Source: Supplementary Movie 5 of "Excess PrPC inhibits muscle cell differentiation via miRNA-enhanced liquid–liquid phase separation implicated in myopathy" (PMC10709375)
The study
The authors ask how the cellular prion protein (PrPC) affects differentiation and autophagy in skeletal muscle cells, using patient muscle and the mouse myoblast line C2C12. Part of the work tests how PrPC and microRNAs behave together, in the test tube and in living cells.

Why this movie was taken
It is one of two movies (4 and 5) of living C2C12 cells stably expressing wild-type mouse PrPC joined to mCherry (red) and transfected with FAM-labelled miR-214-3p (green, 10 µM). Movies 2 and 3 are the matching controls with mCherry alone. Imaging began about 30 min after transfection on a Zeiss LSM 880 Airyscan confocal, 63x oil objective. Three panels show the same field: red channel, green channel, merge (overlap looks yellow). White arrows were added by the authors at the matching position in each panel. Printed clocks run from 0 to about 3 min 31 s; the green panel's last clock appears to read a few seconds earlier. Scale bar 5 µm.

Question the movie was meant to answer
How are PrPC-mCherry and the labelled microRNA distributed relative to each other in a living myoblast, and does this change over time?

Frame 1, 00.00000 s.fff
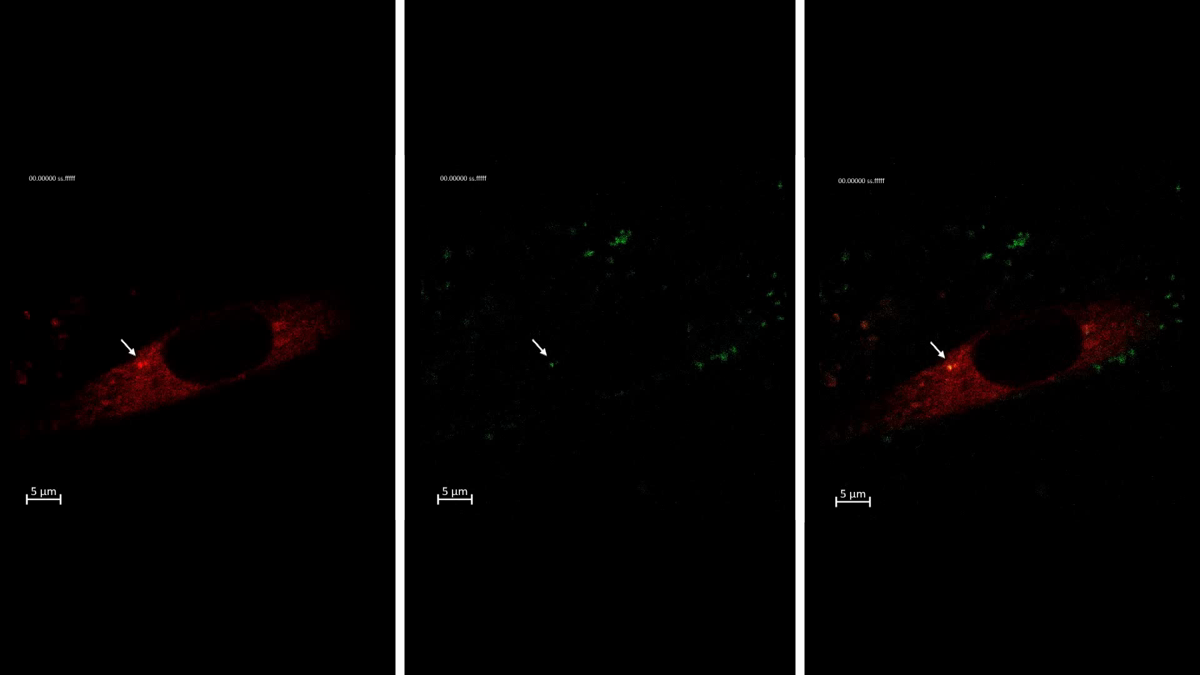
This is a spindle-shaped C2C12 myoblast, a proliferating muscle precursor, carrying extra PrPC as an mCherry fusion. PrPC normally enters the ER, gains a GPI anchor, passes through the Golgi to the outer plasma membrane, and cycles through endosomes. Transfected RNA usually enters by endocytosis of carrier complexes, and escape to the cytosol is inefficient (PMC9968291). The experiment asks whether PrPC and miR-214-3p come together in the living cell, and whether they stay together.

At the start, PrPC-mCherry fills the cytoplasm on both sides of the nucleus as a grainy mesh with brighter puncta, without a strong surface rim. This probably reflects ER and vesicular pools. The nucleus is dark, which argues against much free mCherry: mCherry alone fills the nucleus in the control movies. Most FAM-miR-214-3p sits in clusters beyond the PrPC-labelled cell body or along its edge, probably carrier complexes on the dish, at the membrane or in unlabelled neighbours. At the arrow, two PrPC puncta sit side by side, about 0.9 µm apart. The brighter one coincides with a small miRNA focus, and its partner nearer the nucleus carries only weak FAM. A shared endosome or a PrPC–RNA condensate could each explain this; PrPC can form condensates in vitro, and RNA modulates them (PMC10641668), but overlap alone does not show binding. Most PrPC has no detectable miRNA beside it.

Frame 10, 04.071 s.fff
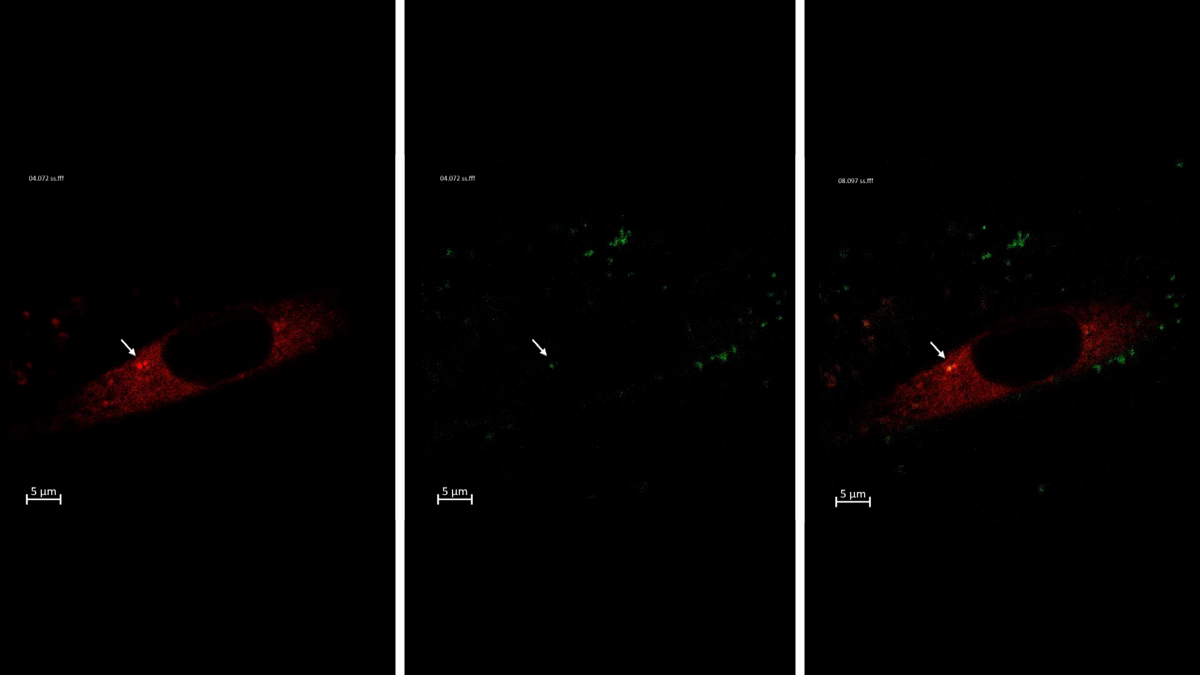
The PrPC–miRNA pair beside the nucleus holds together and barely moves: FAM-miR-214-3p still coincides with the brighter of the two PrPC-mCherry puncta at about 4 s, and at 8 s in the merge, whose clock runs one scan ahead. The second PrPC punctum, nearer the nucleus, is now clearly resolved from the first, with weak miRNA signal. Free miRNA would diffuse out of so small a spot in well under a second, so this miRNA must be confined or bound. Motor-driven vesicles often cover about a micrometre per second, so both bodies are probably tethered or pausing. Two apposed endosomes and two touching PrPC–RNA condensates both fit, but a chance crossing of moving particles becomes less likely.

The large miRNA clusters outside and along the cell edge also stay put, as expected of carrier complexes stuck to the dish or membrane. The PrPC mesh keeps its distribution, with no visible gathering toward the miRNA.

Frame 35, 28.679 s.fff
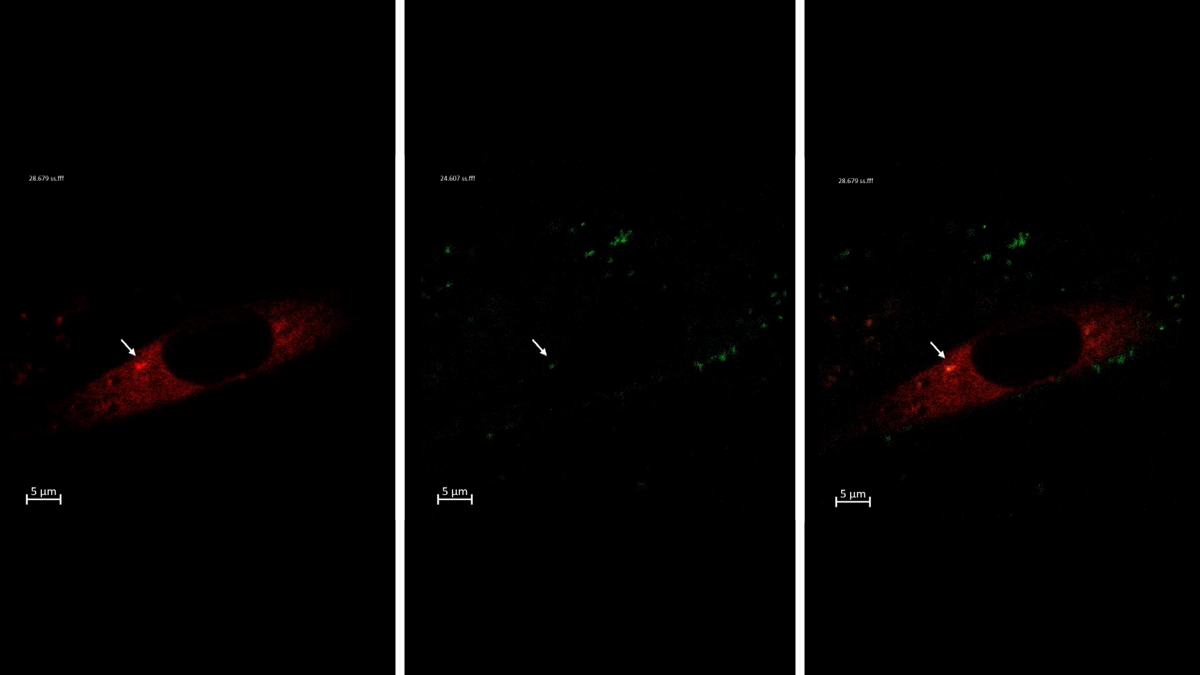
The myoblast keeps the PrPC–miRNA pair beside its nucleus in place for more than 20 s: FAM-miR-214-3p is still there at 24.6 s on its own panel, and the merge at 28.7 s still shows it on the brighter PrPC-mCherry punctum, with the second PrPC punctum touching it on the nuclear side. Across successive scans the focus shifts by less than 0.2 µm. Small vesicles diffusing freely in cytoplasm would probably wander further and separate, so both bodies are likely anchored together or caged by cytoskeleton or ER. Two liquid droplets in full contact often round up within seconds; these have not, so if they are condensates they are probably viscous or held apart by a boundary.

Association remains rare. No other clear overlap forms inside the cell, and the large miRNA clusters at and beyond the edge neither enter nor draw PrPC toward them. The PrPC mesh surrounds small dark gaps, probably organelles that exclude it; any change in their sharpness could be slight focus drift rather than new vacuoles.

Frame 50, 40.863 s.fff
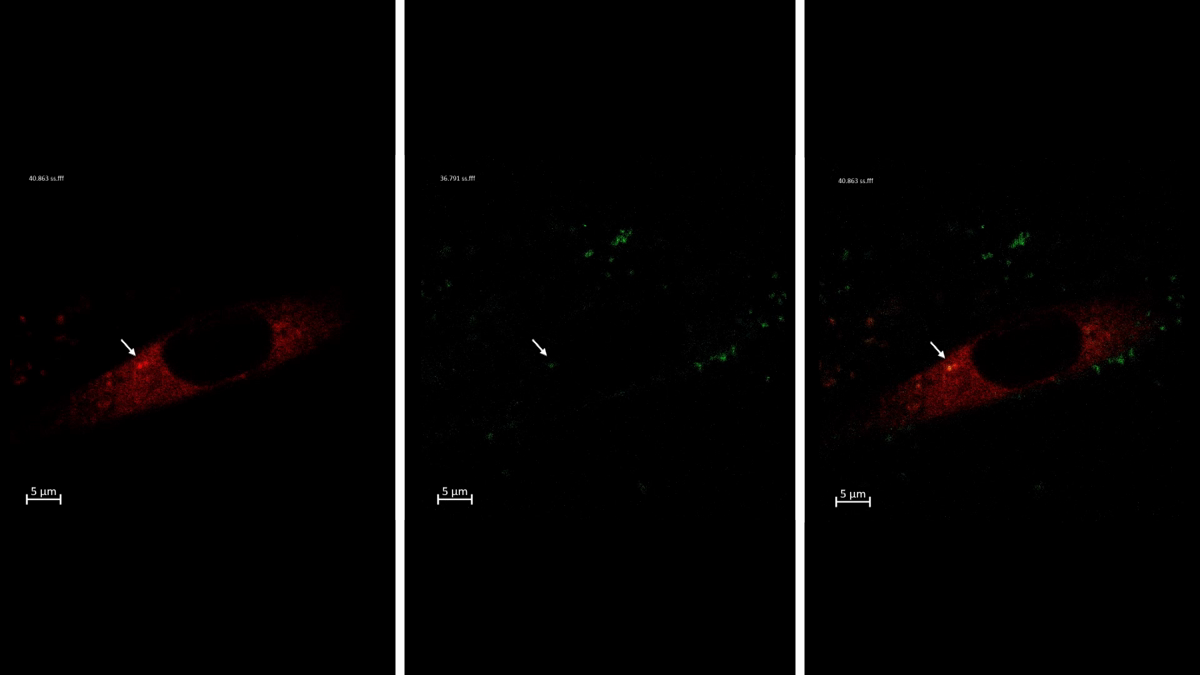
The myoblast still holds its PrPC–miRNA pair beside the nucleus. FAM-miR-214-3p remains at the spot on its own panel at 36.8 s, and at 40.9 s in the merge it still coincides with the brighter PrPC-mCherry punctum. Both PrPC puncta remain, about 0.7–1 µm apart, and their combined mCherry signal has not fallen, so PrPC is not visibly leaving. The miRNA spot has lost roughly a fifth of its starting signal. The stationary complexes on the dish also fade steadily, so photobleaching probably accounts for most of this, and nothing yet shows release.

Farther from the nucleus, toward the tapering end, a few PrPC puncta stand out among dark gaps, as expected of vesicles and organelles in a thin optical section. These puncta carry no clear miRNA signal, so PrPC-rich structures do not all hold detectable miRNA. The miRNA clusters at and beyond the cell edge stay put, with no visible uptake.

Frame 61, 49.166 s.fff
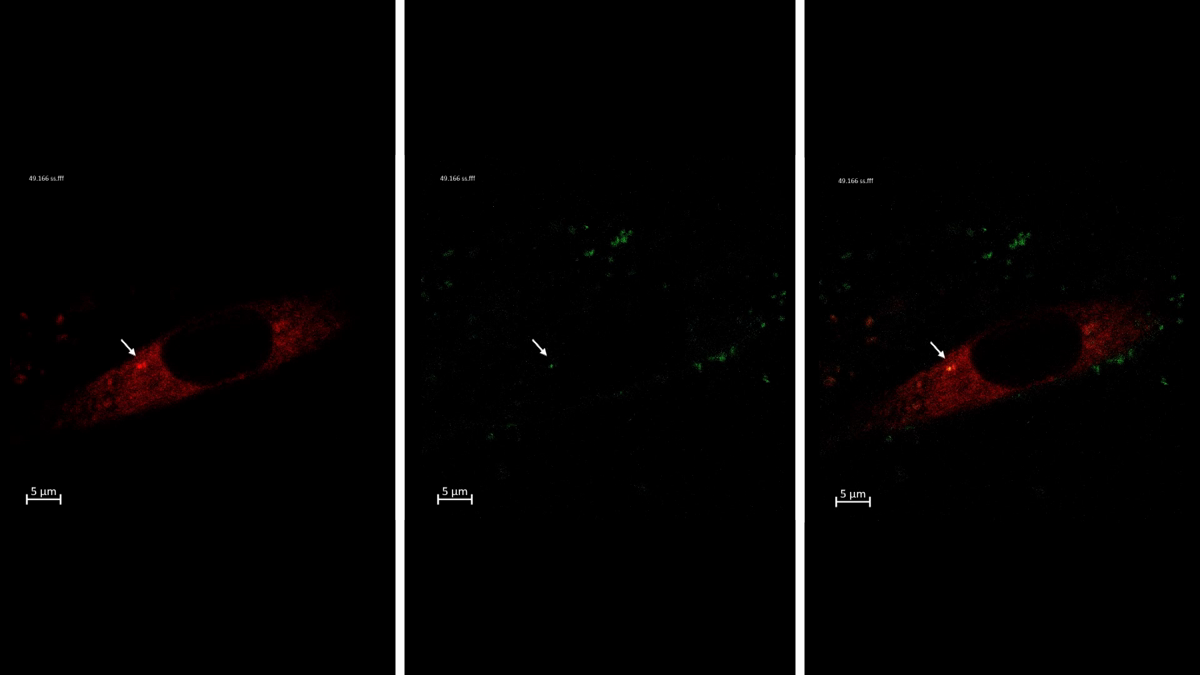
The myoblast keeps miR-214-3p and PrPC together beside its nucleus. All three panels now carry the same 49.2 s clock, so the FAM spot and the PrPC-mCherry punctum coincide within one scan, which rules out a timing mismatch between panels. The neighbouring PrPC punctum is still there at 44.9 and 49.2 s, now slightly closer at about 0.8 µm, and the main punctum keeps its intensity. Both bodies therefore behave as one slow-moving unit, either apposed endosomes or PrPC–RNA condensates that touch without merging.

Toward the tapering end, the PrPC puncta and dark gaps persist with only scan-to-scan flicker. No other clear miRNA focus appears in the cytoplasm. The miRNA clusters at the cell edge show no visible entry. Beyond the far end of the cell, one miRNA particle brightens at 49 s, probably a carrier complex tilting into the optical section.

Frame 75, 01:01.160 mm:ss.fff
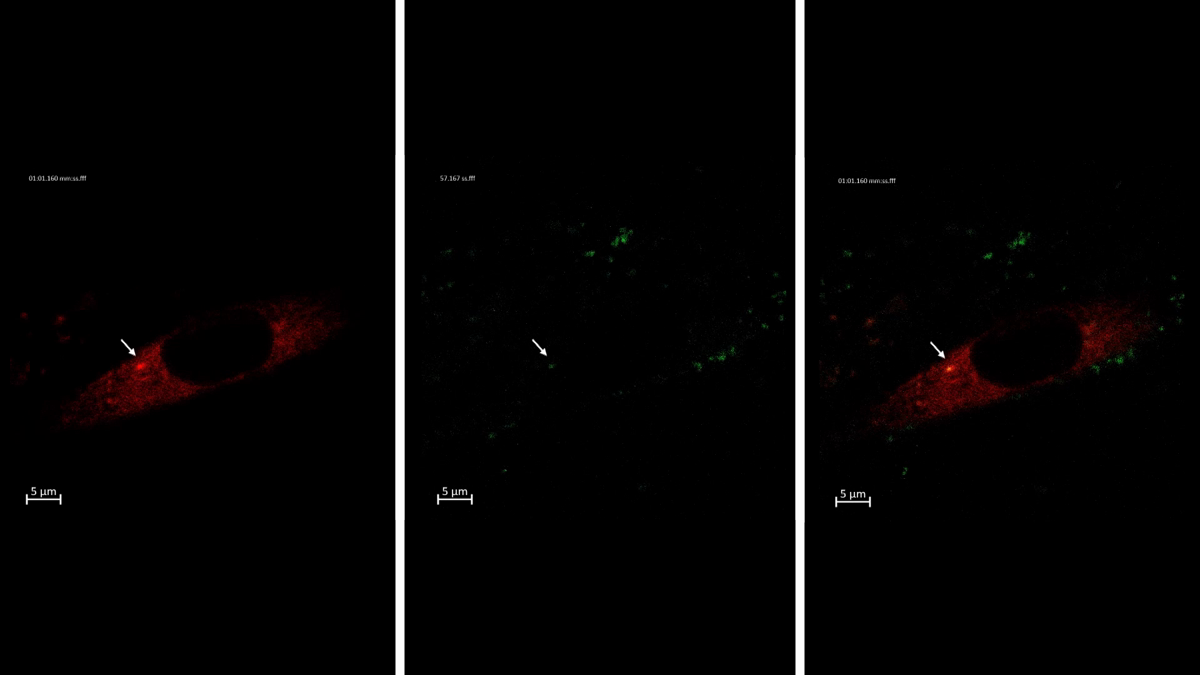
The myoblast keeps its PrPC–miRNA focus beside the nucleus past one minute, with only about 0.2 µm of displacement. The two PrPC puncta now draw together: the second one dims by about a quarter and sits closer to the first, so at 57 and 61 s they look like one broad body. This could be an approach toward fusion, or the pair turning so that one lobe moves partly behind the other. FAM-miR-214-3p is still there at 57.2 s on its own panel, no weaker than expected from its gradual fading, which the complexes fixed to the dish share. Bleaching is therefore enough to explain it, without miRNA release or acid quenching of the dye.

Outside the cell, one miRNA particle beyond the far end vanishes from the optical section by 53.2 s, and another appears several micrometres off the tapering end at 57.2 s and brightens. Some carrier complexes are therefore probably loosely held rather than fully stationary. None visibly enters the cell.

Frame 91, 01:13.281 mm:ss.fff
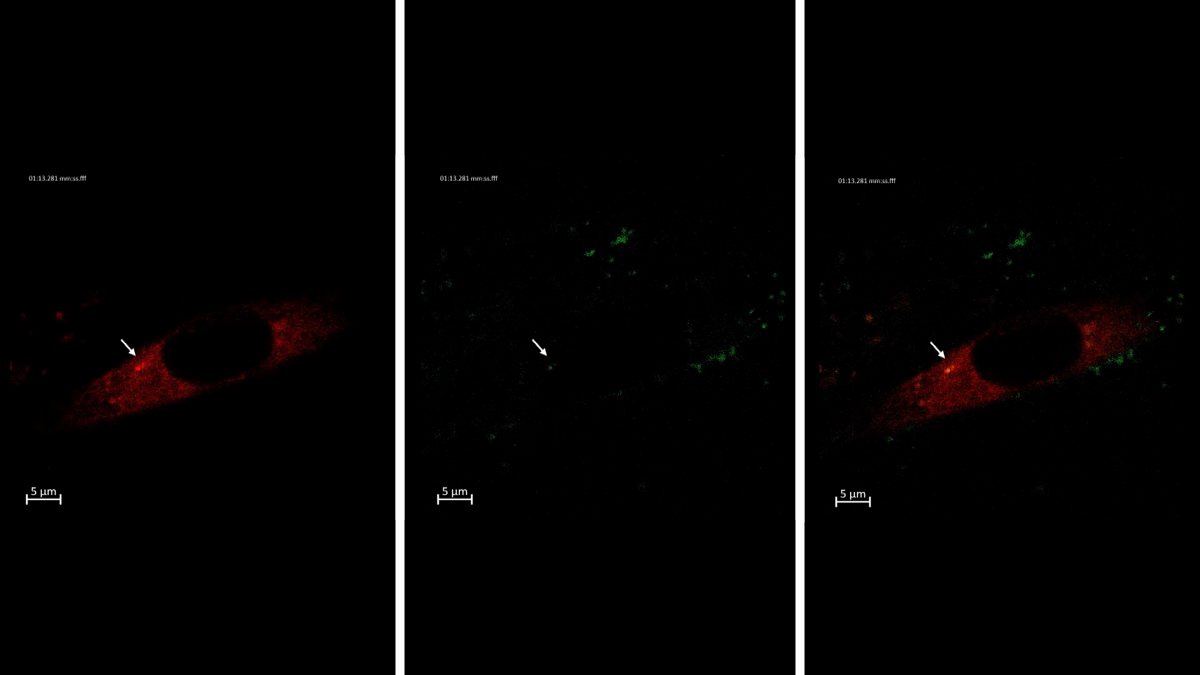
The myoblast still holds miR-214-3p and PrPC together beside its nucleus at 73.3 s, now through three successive scans in which all panels share the same clock. The two PrPC puncta that had drawn together part again: by 69–73 s the second is as strong as at the start and lies about 0.8–0.9 µm from the first. The approach at one minute was therefore not a completed fusion, and turning of a joined pair explains it better. The pair also begins to shift, by about 0.3 µm away from the near flank and deeper into the cytoplasm. PrPC and miRNA move together, as one confined unit should. The FAM spot fades no faster than the dish complexes, which gives no support to release or quenching.

On the opposite side of the nucleus, a PrPC punctum that has brightened since about 45 s remains distinct. It carries no clear miRNA, and is probably a vesicle entering the optical section. The miRNA particle off the tapering end is gone from view by 65 s, while the large edge clusters stay attached and none visibly enters.

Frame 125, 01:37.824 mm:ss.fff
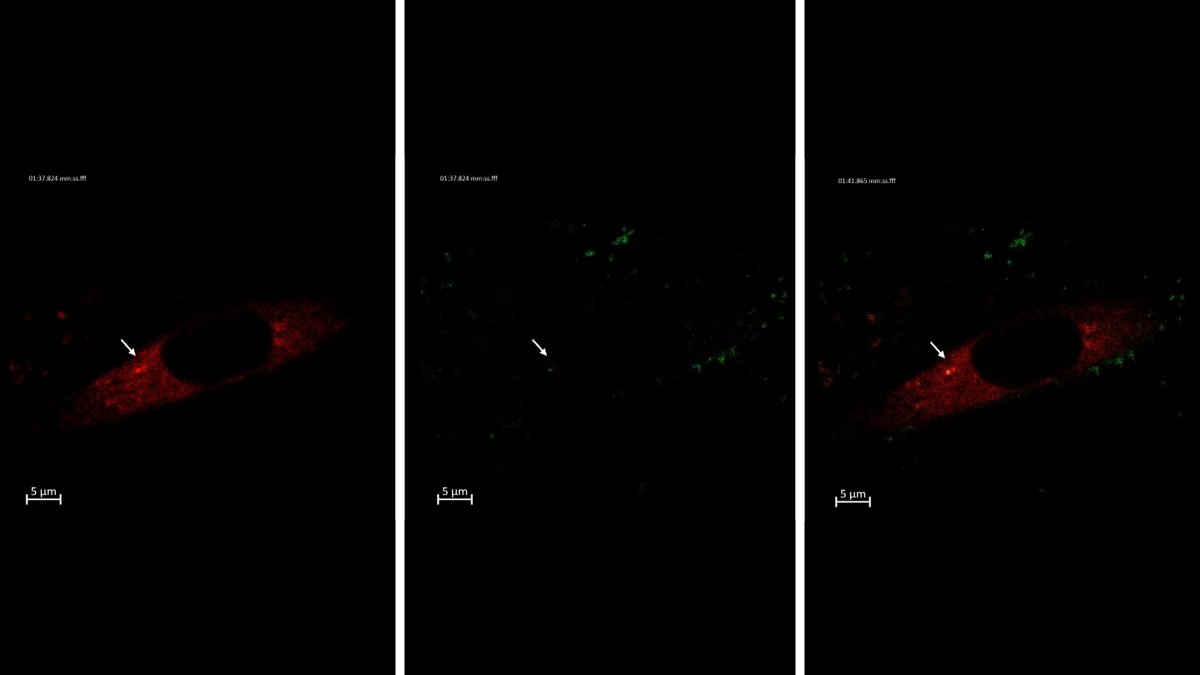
The myoblast keeps its PrPC–miRNA pair beside the nucleus past 97 s. The whole pair has moved about 0.6 µm from its starting place, most of it since 65 s, while the nucleus moves by no more than about 0.1 µm. This is slow transport or drift of one tethered unit inside the cytoplasm, not movement of the cell. The two PrPC puncta stay about 0.8 µm apart and travel together. Most FAM-miR-214-3p sits on the outer one, and a weak second signal, about a fifth as strong, accompanies the one nearer the nucleus. The adjacent bodies therefore probably hold unequal miRNA cargo. Apposed vesicles, a lobed endosome or two adhering condensates would all do this.

The PrPC mesh stays much the same. Outside the cell, miRNA particles at 86 and 94 s reappear at the same sites as those seen near 49 and 57 s, so they are probably tethered complexes bobbing through the optical section rather than drifting free. The clusters on the cell's edge have crept about 0.3 µm toward the cell centre since the start, unlike those on the dish, which suggests they sit on the cell surface. None visibly enters.

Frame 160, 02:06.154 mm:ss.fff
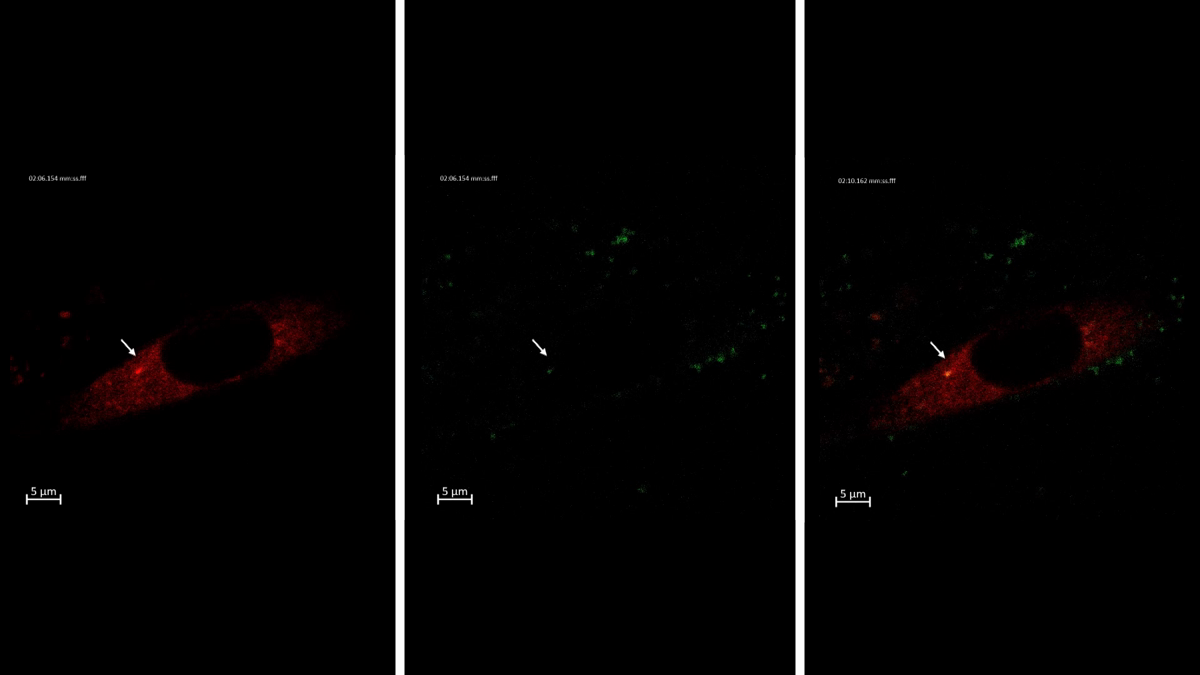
The myoblast keeps miR-214-3p with PrPC beside its nucleus past two minutes, and the PrPC pair now becomes one body. Two puncta about 0.8 µm apart are still resolved up to about 118 s; by 122–126 s they form a single short rod, with no gap between them, and the merge at 130 s still shows one body. The weak second miRNA signal also drops, leaving FAM-miR-214-3p as one spot on the brighter end. Coalescence of two condensates, or fusion of two endosomes, would look like this. So would rotation of a joined pair that hides one lobe, as may have happened near one minute. Allowing for the slight dimming of the mesh, the combined PrPC signal changes little, which fits coalescence but is too noisy to prove it.

The FAM spot at 126 s is no weaker than at 98 s, so the miRNA appears to be retained. The PrPC mesh dims slightly across the whole cell, which suggests bleaching rather than redistribution. No other clear intracellular overlap forms, and the attached miRNA clusters still show no entry.

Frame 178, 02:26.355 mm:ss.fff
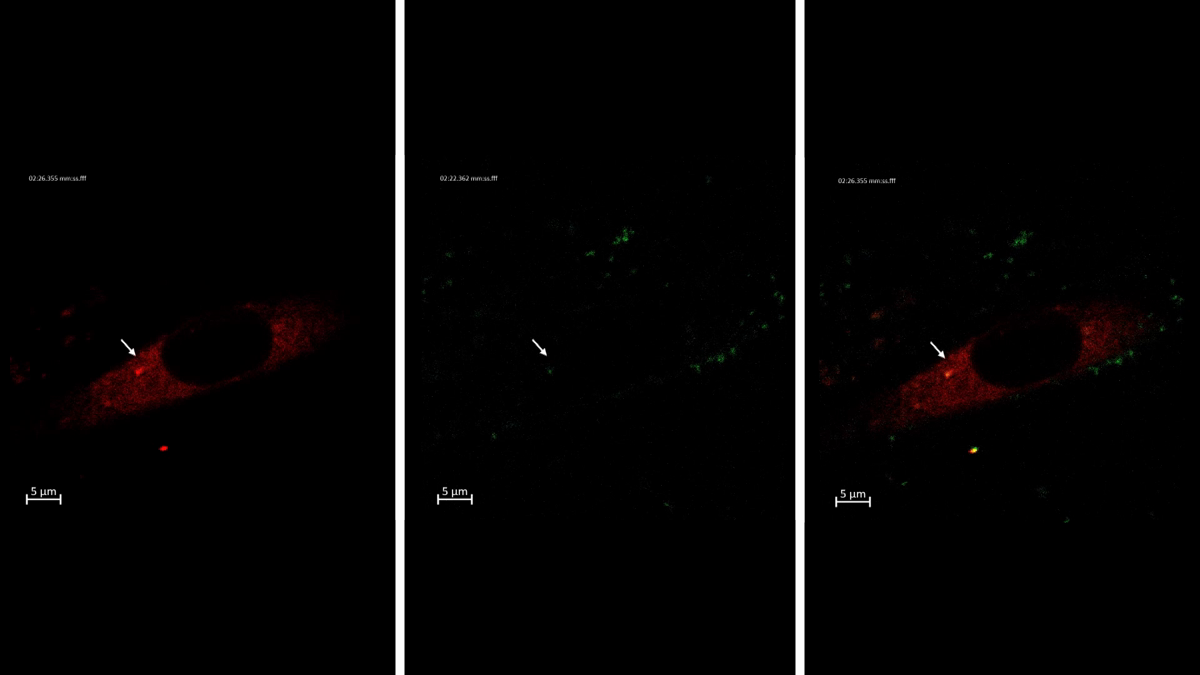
The myoblast keeps miR-214-3p with PrPC beside its nucleus to 146 s. The PrPC stays a single body, with a faint tail toward the nucleus around 138–142 s but no return of the two separate puncta, and FAM-miR-214-3p is still a faint single spot at 142 s.

The new event is outside the cell. A particle strong in both the mCherry and FAM channels appears several micrometres from the cell's flank, as bright in mCherry as the brightest PrPC punctum and far stronger in FAM. The myoblast has not visibly released it: one scan earlier a dim, mostly mCherry particle lay about 3 µm away on the side farther from the cell, so it probably came in from the medium. The FAM panel lacks it only because it lags one scan. A similar drifting particle with both signals passes the cell in one of the mCherry-only control movies, so it needs no PrPC; debris with broad autofluorescence or shed reporter stuck to carrier would do. It shows that overlap of the two signals can arise without any intracellular meeting of PrPC and miRNA.

